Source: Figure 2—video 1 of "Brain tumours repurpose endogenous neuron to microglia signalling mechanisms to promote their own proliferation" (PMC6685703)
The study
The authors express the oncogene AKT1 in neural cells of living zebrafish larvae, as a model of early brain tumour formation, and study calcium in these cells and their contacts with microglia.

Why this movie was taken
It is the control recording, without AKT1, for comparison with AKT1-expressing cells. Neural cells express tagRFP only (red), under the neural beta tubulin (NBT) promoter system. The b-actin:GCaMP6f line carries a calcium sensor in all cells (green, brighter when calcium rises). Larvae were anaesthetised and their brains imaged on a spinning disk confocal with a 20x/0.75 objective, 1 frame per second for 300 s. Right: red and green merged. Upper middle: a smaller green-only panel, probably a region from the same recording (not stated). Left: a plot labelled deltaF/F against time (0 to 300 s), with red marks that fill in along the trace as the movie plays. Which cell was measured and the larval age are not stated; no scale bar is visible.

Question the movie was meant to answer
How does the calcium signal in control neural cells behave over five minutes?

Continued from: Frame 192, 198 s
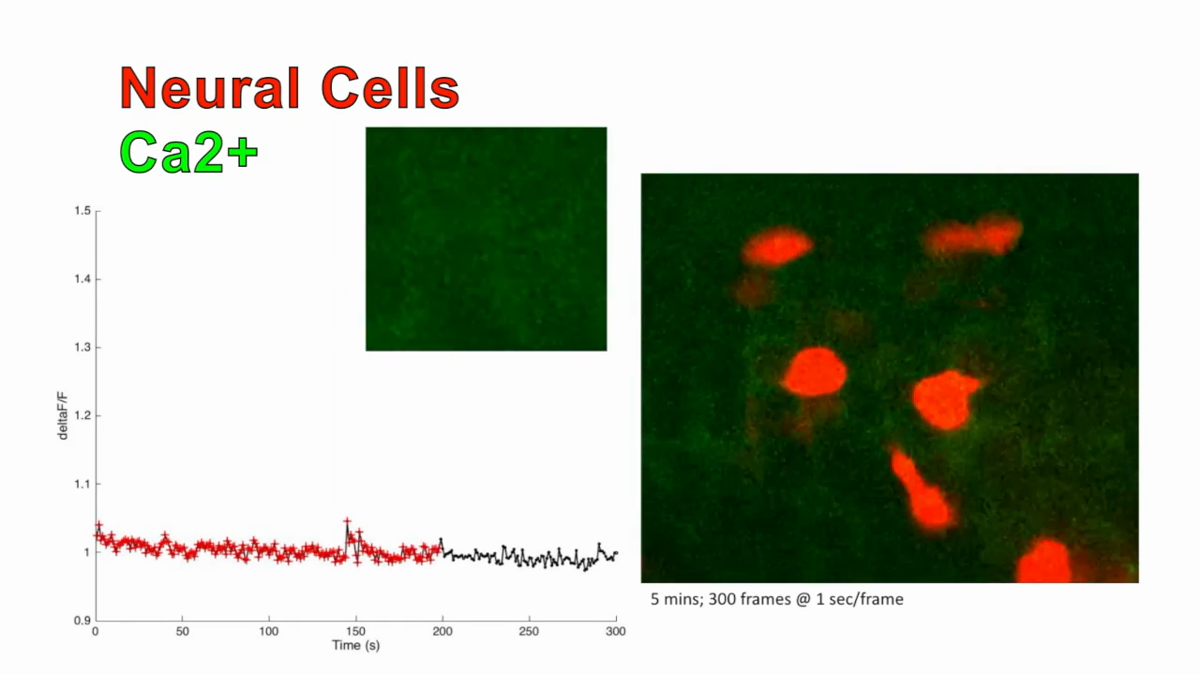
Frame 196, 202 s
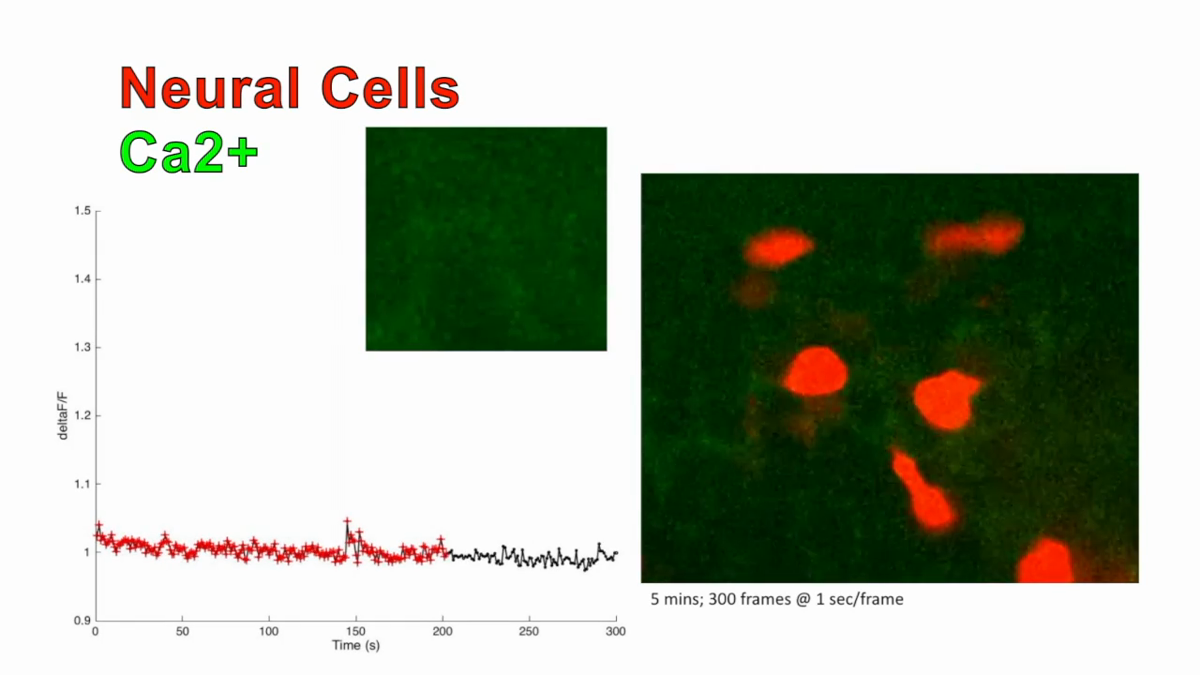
Calcium in the measured control cells stays near rest over these few seconds. The marked trace touches about 1.02 near 199 s, then is back around 1.00 within a couple of samples and ends near 203 s. A single spike or a little store release, quickly pumped away, could leave such a blip. However, it is about half the height of the 145 s peak, similar to the bump near 40 s, and lacks the slower decay that would mark it as a transient, so noise explains it equally well.

The broad GCaMP6f brightening in the merged view at 198 s is not a safe source for it, because the sensor-only panel showed that same moment about 8 s earlier. Over these seconds no tagRFP-positive soma or neighbouring cell brightens alone, and the somata keep their outlines and positions, so a clear movement or focus change is not visible either. In the trace, the possible rise near 145 s remains the only one that stands out so far.

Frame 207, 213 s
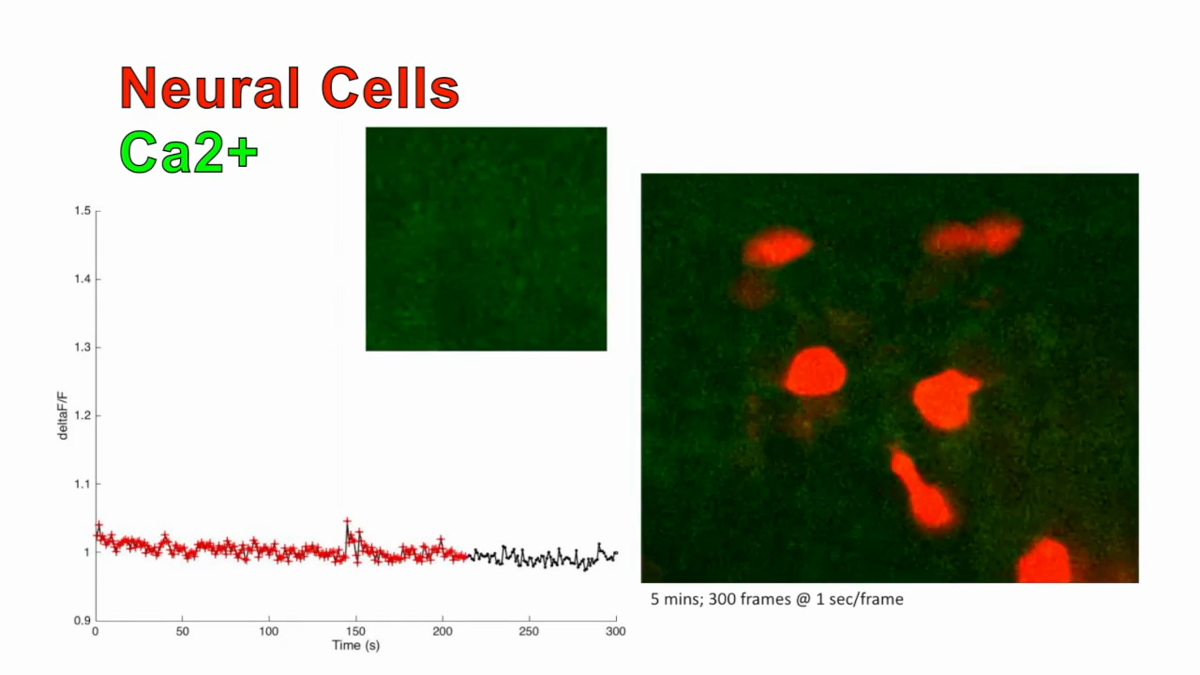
Calcium in the measured control cells stays at rest, with no new transient. The marked trace now reaches about 214 s and runs at roughly 0.99–1.00, one of its flattest stretches. Nothing follows the blip near 199 s, so if that was a small calcium entry, it neither grew nor repeated.

In this stretch the trace varies by only about 1%, less than in earlier stretches. Some of the earlier jitter may therefore be more than camera noise, perhaps tiny calcium fluctuations or slight tissue movement, though ten or so samples are too few to tell.

At about 206–207 s GCaMP6f brightens just beside the process-bearing soma for a second or so and then fades. A brief rise in an unlabelled process there is possible, but it is seen once, outside the area the sensor-only panel covers, and the trace does not rise with it. The tagRFP-positive somata keep their outlines and processes, and their neighbours show no sign of a shared calcium response.

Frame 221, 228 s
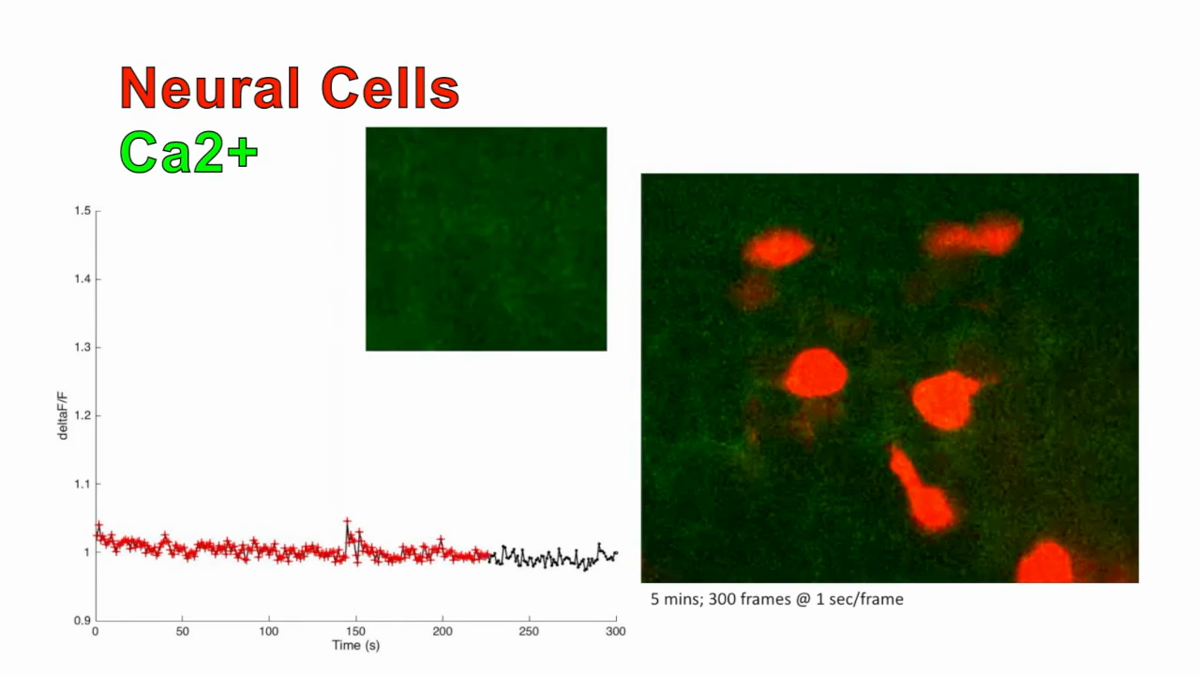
The measured control cells remain at calcium rest. The marked trace reaches about 228 s and stays between roughly 0.985 and 1.005, with no rise and decay to suggest a burst of firing or store release. This extends the unusually flat stretch to about 25 samples, with about half the usual jitter. That modestly supports the idea that some jitter elsewhere comes from tiny calcium fluctuations or tissue movement rather than constant camera noise, though the trace cannot tell these apart.

At 228 s the merged view jumps back to its opening picture: GCaMP6f and tagRFP both brighten at once and the fine grain matches 0 s. This is a replay, not a shared calcium rise, and the trace and the sensor-only panel stay level. The labelled somata were last seen live just before this, with unchanged positions and nearly unchanged areas. Until then no wave had spread through the tissue.

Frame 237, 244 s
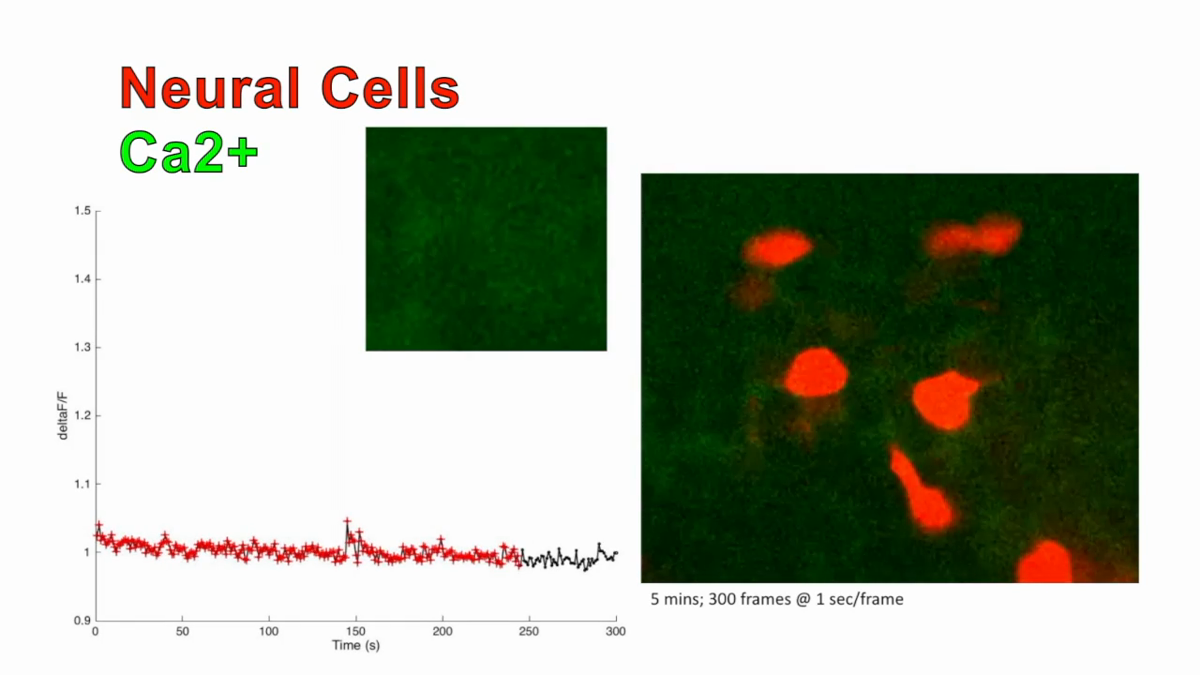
The measured control cells stay near calcium rest, but their unusually flat stretch ends. The marked trace, now reaching about 245 s, dips to roughly 0.985 near 232 s, rises to about 1.01 near 235 s and sinks again to about 0.98. That swing is around 2–3%, with no peak rising clearly above baseline and decaying slowly, so it could be noise or tiny calcium fluctuations but is not evidence of a burst or store release. The average is now slightly below 1.00, which slow bleaching would explain; a small fall in resting calcium cannot be excluded.

Only the sensor-only panel still shows live tissue, and there no cell around the round soma brightens on its own. The merged view holds its opening picture until about 238 s and then starts through the early part of the recording again, so its fading brightness is not calcium clearance, and its steady somata cannot tell whether tissue movement brought the jitter back.

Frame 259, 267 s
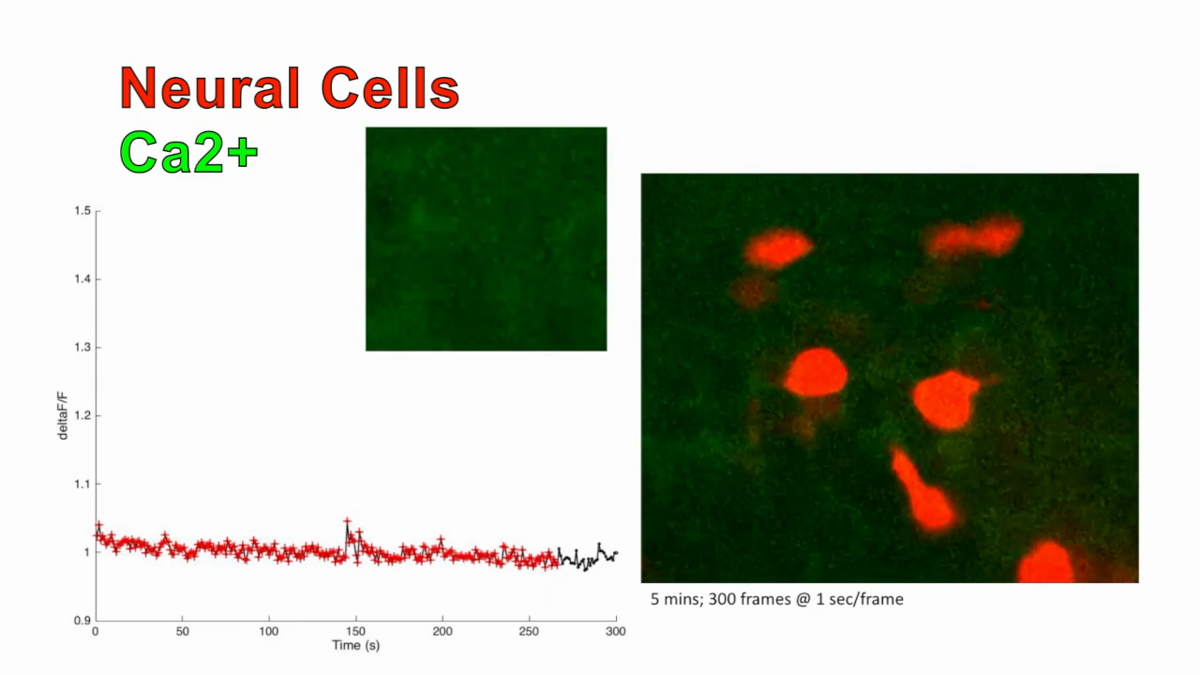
The measured control cells still hold calcium near rest. The marked trace, now reaching about 266 s, stays between roughly 0.98 and 1.005, and none of its 1–2% wiggles has the jump and slower decay of a burst of firing or store release. The average remains slightly below 1.00 and may still be slipping, which fits slow bleaching.

In the sensor-only panel the small patch beside the round soma that flickered between 58 and 86 s brightens again at about 253–257 s, then fades over a few seconds. Its return at the same spot after more than two and a half minutes favours a resident process or cell with occasional calcium rises over something drifting past, though the change is faint. The trace does not rise with it.

This late quiet also bears on cell health. Injured or light-damaged neurons typically lose calcium control and show a sustained rise. After more than four minutes the trace has not climbed, so pumping in the measured cells is probably intact. A very slow rise could be masked by bleaching, and the merged view, now a replay, cannot show whether somata are swelling.

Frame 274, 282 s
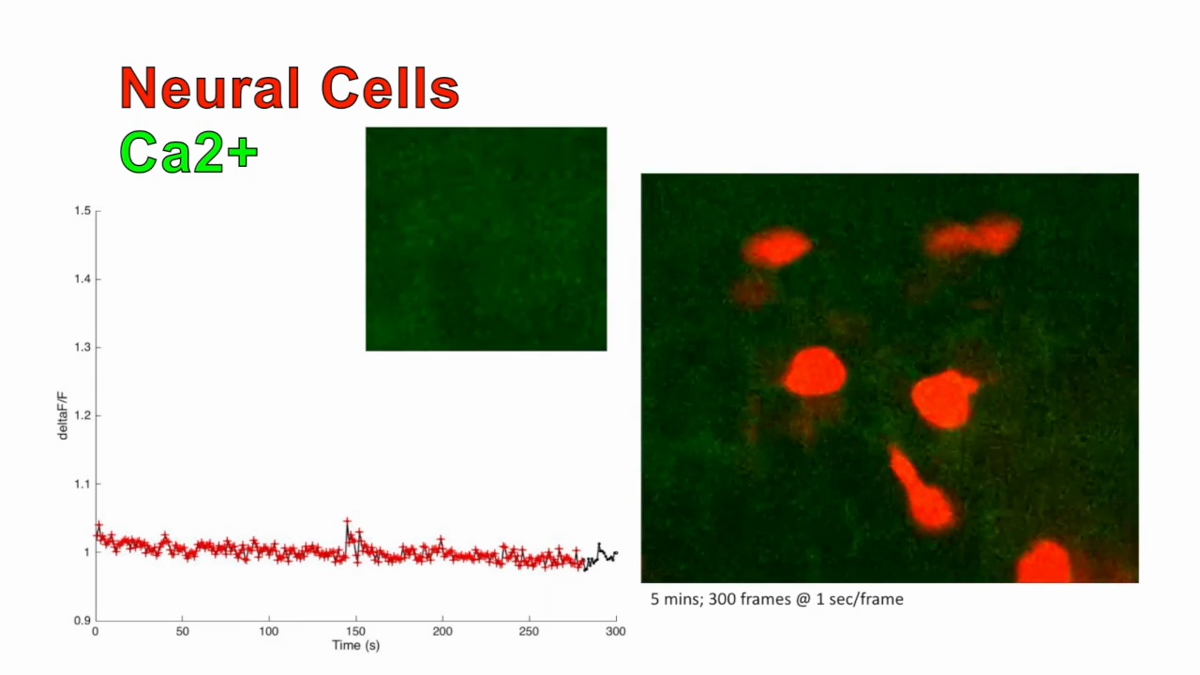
The measured control cells show no calcium transient over these 15 s or so. The marked trace, now reaching about 282 s, stays between roughly 0.975 and 1.005. A brief upward flicker near 277 s reaches only about 1.005 and is gone by the next samples, so it does not suggest a burst of firing or store release. The average remains slightly below 1.00, consistent with slow bleaching while the cells probably keep resting calcium balanced.

In the sensor-only panel GCaMP6f only flickers around the round soma, with no cell brightening in place and no spreading wave. The thin process of one tagRFP-positive soma looks shorter in the merged view, but those images are replayed from the first minute, so this is not a late retraction.

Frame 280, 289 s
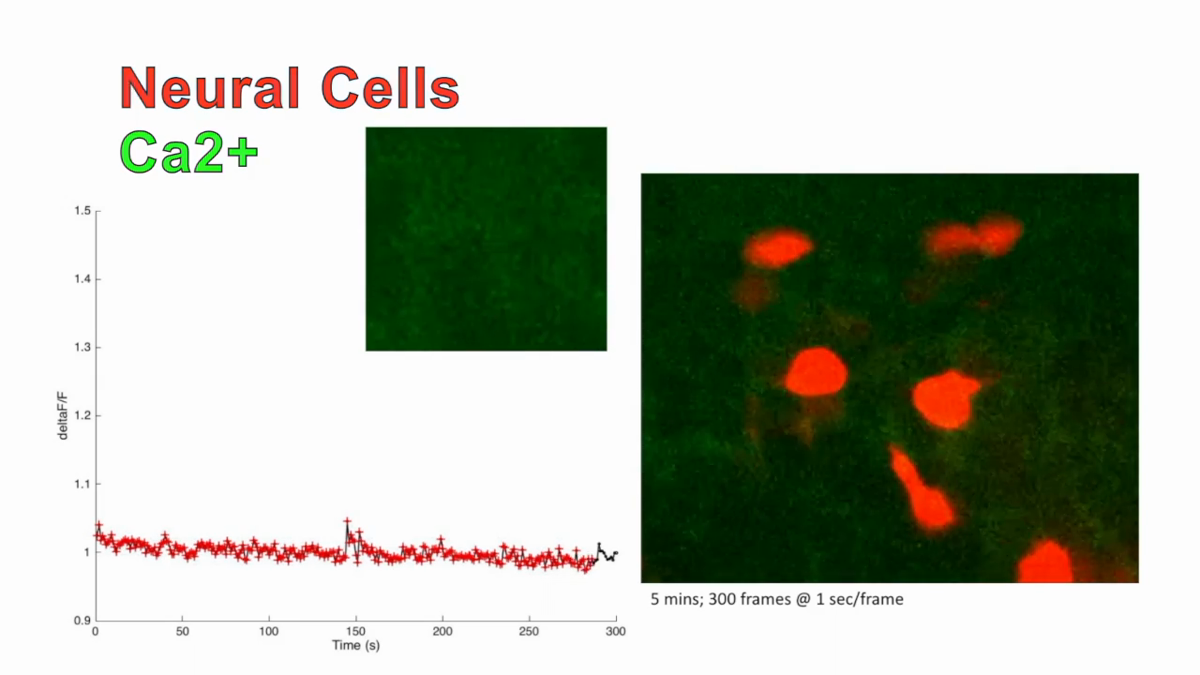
The measured control cells stay at calcium rest, with no sign of a burst or store release. The marked trace, now reaching about 288 s, dips to roughly 0.975 near 282 s and climbs back to about 0.99 over several seconds. A calcium transient would usually rise fast and decay slowly above baseline; this is a small recovery from a dip, within the usual jitter. Bleaching alone would not produce it, so noise, a slight focus change or a small calcium fluctuation could contribute.

In the sensor-only panel no single cell lights up around the round soma and no wave spreads. The merged view is still repeating early images, so it cannot show whether the labelled somata move or change focus during the dip.

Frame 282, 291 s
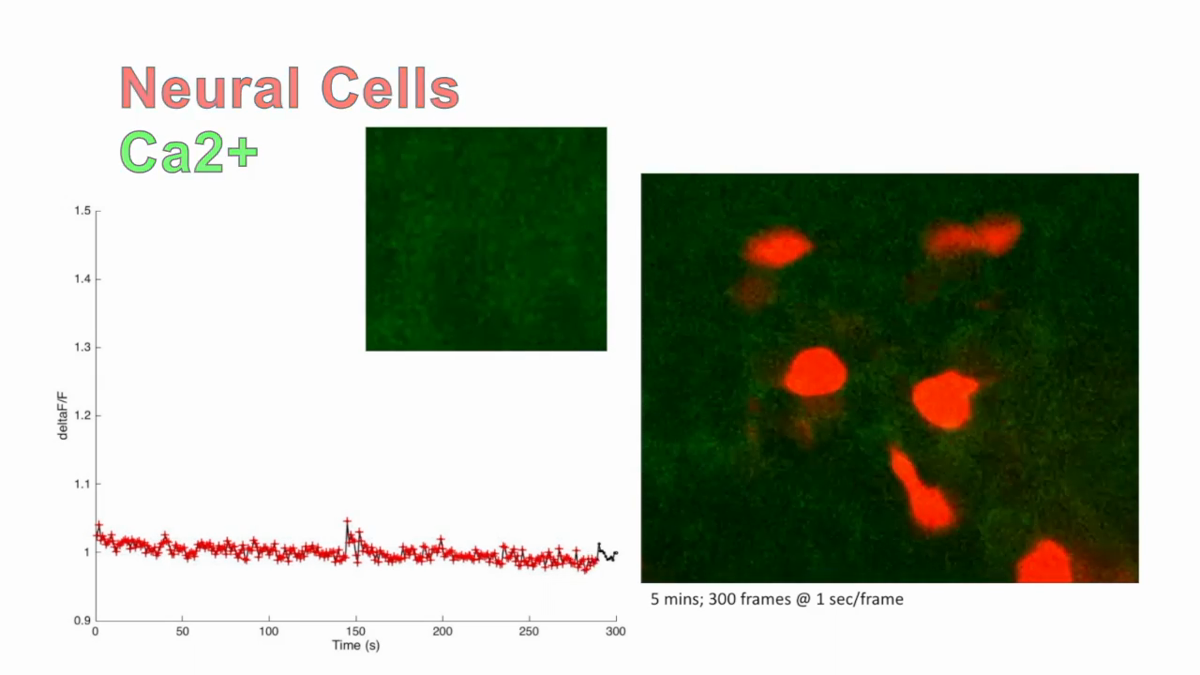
The measured control cells are still at calcium rest at the last marked samples, about 0.99 near 289 s, but a small rise may be starting. The pre-drawn trace just ahead steps up to about 1.01 near 290 s and slips back toward 0.99–1.00 over the next several seconds. A fast rise and slower fall would suit a little calcium entry or store release followed by pumping. At about 2%, though, it is only half the height of the 145 s peak and similar to the bumps near 40 and 199 s, so noise or a slight focus shift could also produce it.

GCaMP6f specks in the sensor-only panel sharpen for a second and fade, no more than the usual flicker, and no wave spreads around the round soma. The tagRFP-positive somata in the merged view are replayed early images, so movement at this moment cannot be checked.

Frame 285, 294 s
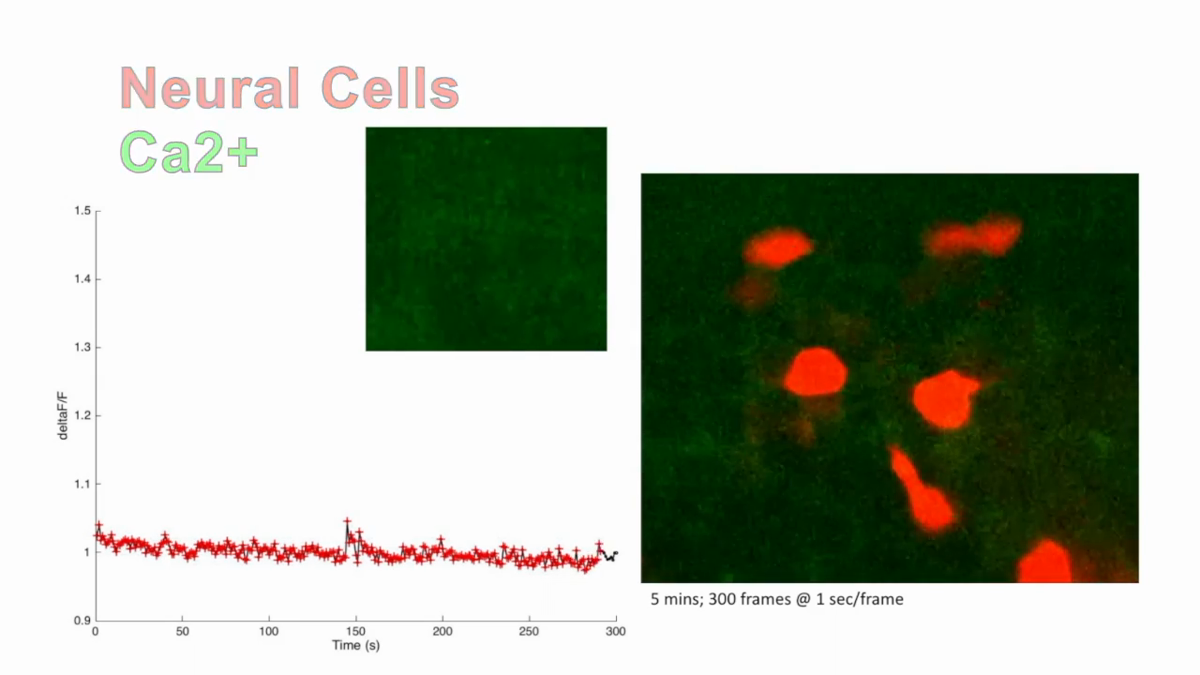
The measured control cells pass through the small bump flagged in my last note without a clear calcium response. The marks now cover its peak, about 1.01 near 290–291 s, and the sensor-only panel changes only in fine mottling, with no cell brightening in place around the round soma. A brief calcium entry followed by pumping remains possible, but a step of about 2% gives no reason to prefer it over noise. The pre-drawn remainder dips to about 0.99 and ends near 1.00, so nothing larger follows.

Over the five minutes, the whole trace stays within about 5% of baseline, and the peaks near 145–152 s are its only candidate event. The measured cells thus probably keep calcium entry and removal balanced, with any firing too sparse, weak or diluted to register, while a few spots in the unlabelled tissue beside them flickered briefly. This is a low-activity baseline for comparison with AKT1-expressing cells, though anaesthesia and the few cells sampled limit how far it generalises.

